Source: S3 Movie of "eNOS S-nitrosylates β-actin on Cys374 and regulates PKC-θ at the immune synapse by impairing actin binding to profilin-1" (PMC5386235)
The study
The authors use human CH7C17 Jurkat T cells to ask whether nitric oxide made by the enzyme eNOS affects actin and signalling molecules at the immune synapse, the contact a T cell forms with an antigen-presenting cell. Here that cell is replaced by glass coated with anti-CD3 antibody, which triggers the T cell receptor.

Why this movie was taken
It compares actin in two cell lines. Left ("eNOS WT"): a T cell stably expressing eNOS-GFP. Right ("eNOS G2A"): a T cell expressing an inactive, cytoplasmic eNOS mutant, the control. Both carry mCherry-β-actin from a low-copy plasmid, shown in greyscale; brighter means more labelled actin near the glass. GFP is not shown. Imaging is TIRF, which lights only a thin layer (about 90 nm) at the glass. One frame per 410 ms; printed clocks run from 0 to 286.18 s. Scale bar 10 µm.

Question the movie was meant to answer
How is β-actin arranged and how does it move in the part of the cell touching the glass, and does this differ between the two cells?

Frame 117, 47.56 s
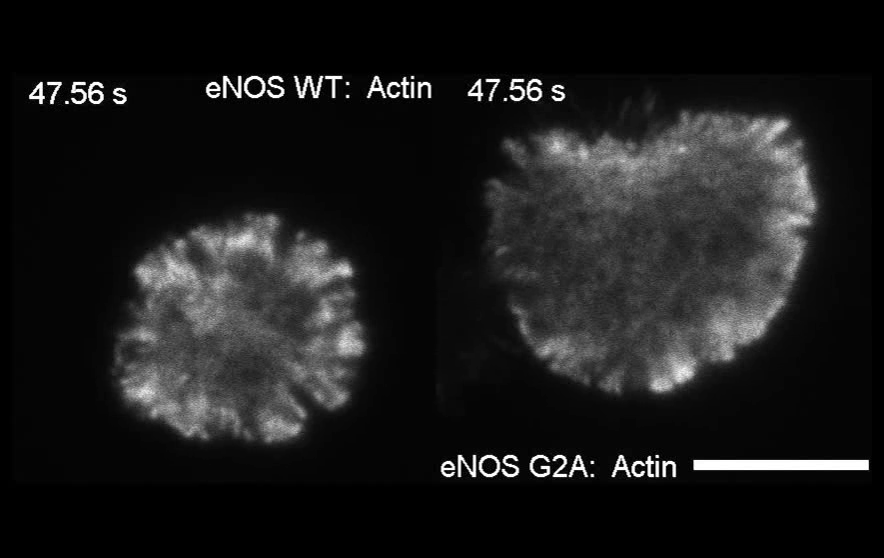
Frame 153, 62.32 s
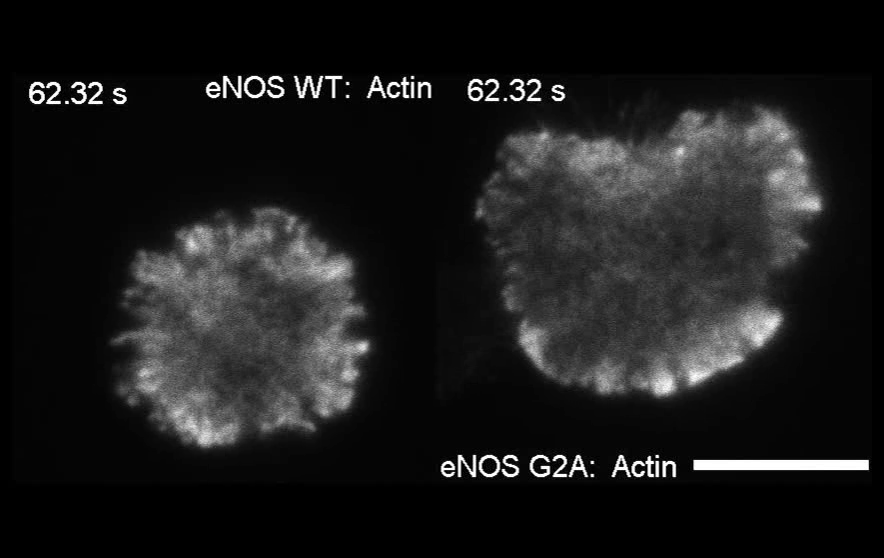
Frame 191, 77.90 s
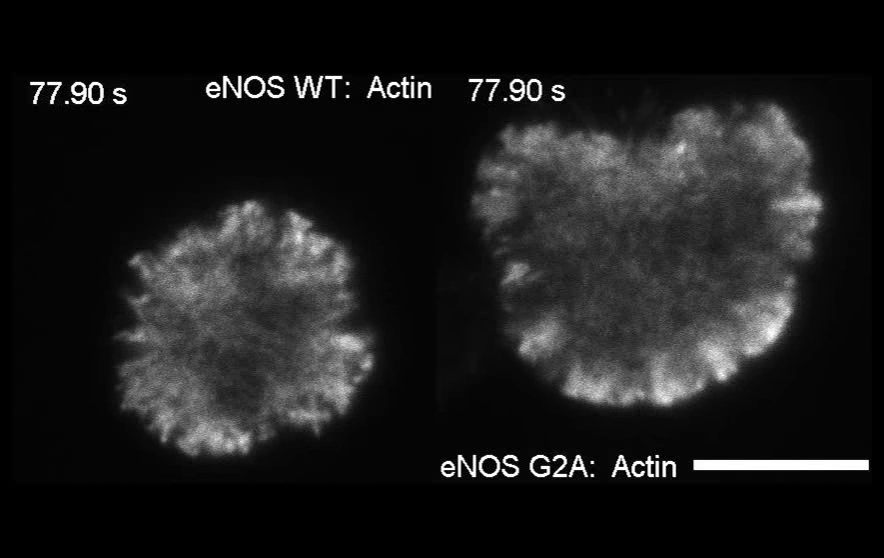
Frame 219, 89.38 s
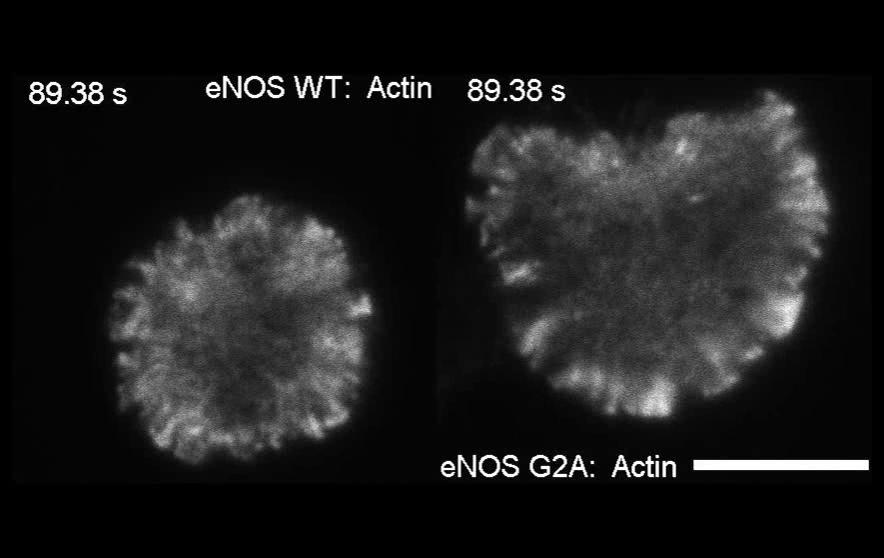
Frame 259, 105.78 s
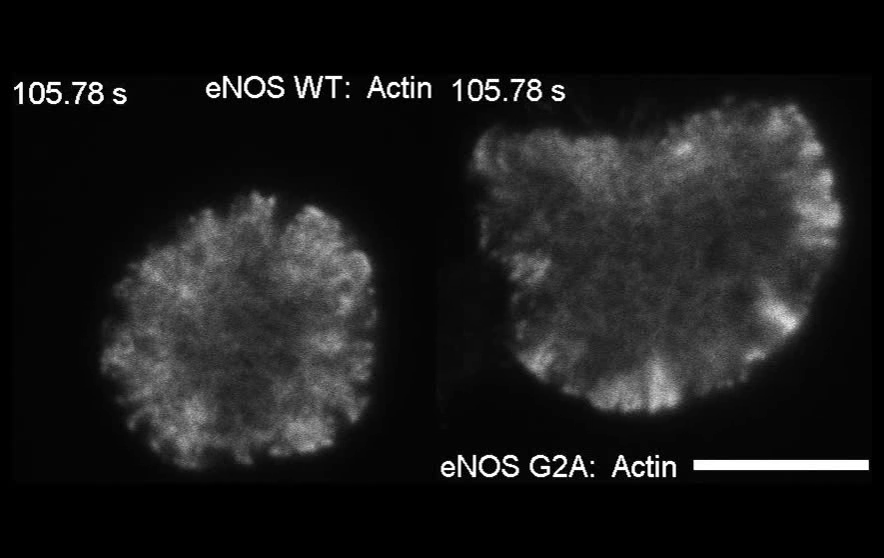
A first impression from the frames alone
Long-lived interior actin focus beside the notch grows into a granular patch. A compact bright spot is visible beside the notch by about 48 s, stays nearly in place to about 106 s, then broadens into a mottled patch a few micrometres wide that remains recognisable, dimmer, to the end. Rim structures turn over in seconds to tens of seconds, so this one is unusually persistent and does not obviously follow inward flow. The notes do not explain it. It could be a podosome-like protrusion, WASP-dependent actin foci, actin around a docked organelle, or simply membrane pressed closer to the glass.

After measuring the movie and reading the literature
A parked actin patch beside T cell's notch
In the one control T cell filmed, a bright actin spot just inside a dent in the cell's edge stays in place for about 70 seconds and then becomes a 2-micrometre patch that lasts to the end of the film, but whether this is extra actin or cell surface held closer to the glass was not tested.

What cannot be decided comes first. No movie here carries a membrane, receptor or nucleator marker, and only 1 G2A cell and 1 WT cell show actin at the glass. Cause and repetition are therefore untested.

The thing seen is real. Just inside the notch of the G2A cell a 0.7-0.8 µm spot appears at about 33 s and stays on the same pixel until 104 s. The same place shows no spot before 30 s, so it is not a permanent bright point in the optics. It then becomes a 1.6-2.1 µm patch that is recognisable to the end. Relative to the cell mean it rises from 1.39 to 2.04 and falls to 1.51, while the nearby ring stays at 1.09-1.29, which bleaching cannot give. Its mean contrast is the highest of the deep sites in these 2 cells.

Its persistence, however, is less unusual than the first reader thought, and than I first wrote. Counting all interior spots with one detector gives 31 tracks longer than 40 s in the G2A cell and 56 in the WT cell; 5 and 4 exceed 100 s. Four of the 5 G2A tracks ended within 0.5 µm of their start, and only one of those lies in the patch. The left side of the notch holds more long tracks than the patch does. What stands out is brightness and growth at a fixed place, not lifetime.

Nor is the patch unrelated to flow. Actin on its right moves toward it at 0.03-0.04 µm/s and nearly stops at its margin, with no matching inflow from left or below. The low speed inside is genuine: injected shifts were recovered.

Two explanations remain close. Extra actin held where flow ends (about 42%) suits the early focus, whose peak rises while the floor hardly changes. Cortex closer to the glass (about 38%) suits the later stage, when the floor rises too and the texture resembles neighbouring mesh. Podosome or WASP-type foci are less likely, since published foci move inward and were not found in Jurkat cells.

The source paper prints the structure in Figs 4D and 4E without comment in the passages I read. Figs 3B and 9F show no obvious counterpart in 6 fixed cells at 15 min. The nearest paper, PMC4355629, already cites actin build-up over immobilised receptors. What is left is a modest single-cell description. Interference reflection or a membrane dye beside actin, then FRAP, would decide.

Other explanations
1. Cortex or membrane pressed closer to the glass, perhaps under the cell body: about 38%, raised after a check. For: uniform brightening and ordinary texture after 107 s; the undated bright-field panel puts the cell body over the upper footprint. Against: the compact, textured early focus (texture 0.171). The GFP panel shows no bright spot near the notch but is dim, undated and differently outlined, so it decides nothing. A mixture, focus first and closeness later, is possible.
2. Podosome-like or WASP-type foci: about 10%. For: size, cluster. Against: published T-cell foci move inward at about 6.6 µm/min and were not found in Jurkat; no ring or marker here.
3. Actin at a docked centrosome, Golgi or other organelle: about 5%. For: one main site. Against: reviews describe actin reduction there (abstracts). No marker.
4. Chance: the brightest of many ordinary long-lived spots, or unrelated spots in one place: about 5%. For: the counts in a check. Against: contrast above every other deep site and growth against the cell mean. Bleaching, repeated frames and a permanent hot spot are rejected.

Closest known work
Nearest opened: PMC4355629. Same: micron-scale actin puncta at the activating face of T cells. Differs: its WASP-dependent foci sit on TCR clusters, move inward and were not detected in Jurkat. It cites build-up of flowing actin over immobilised TCR in Jurkat and primary cells, which is close to my leading reading. Left as new: only a description of one patch growing and staying put in one Jurkat-line cell.
PMC6898998 (opened): foci seen in primary T cells, not Jurkat; differs by a stationary cluster here.
PMC7049817 (opened): foci spread across the synapse, fewer as symmetry breaks; here one patch in an asymmetric cell.
PMC12936205 (opened): outward actin waves in primary cells, missing in Jurkat; no wave here.
PMC10202956, PMC6858452 (abstracts only): podosomes in other cells; resemblance only.
PMC7890359, PMC4448150 (abstracts only): central actin reduction with centrosome polarisation; opposite sign.

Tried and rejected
Rejected: bleaching; repeated frames; permanent hot spot or debris; flow-estimator bias in the patch. On the left flank the injected-shift test reads 0.013 µm/s with no shift, so that zone is not fully still.
Withdrawn from my first report: that six >40 s tracks make the patch special. Those were hand-chosen boxes; counting every interior window shows long tracks are common, more so in WT.
Rejected: inflow from all sides; the patch as the only persistent structure.
Inconclusive: membrane closeness by texture and by percentiles, GFP panel. Not testable: eNOS effect (one cell per line), repetition.
Analysis faults: a check ran out of memory; the a check map was edge-biased and was redone in a check.

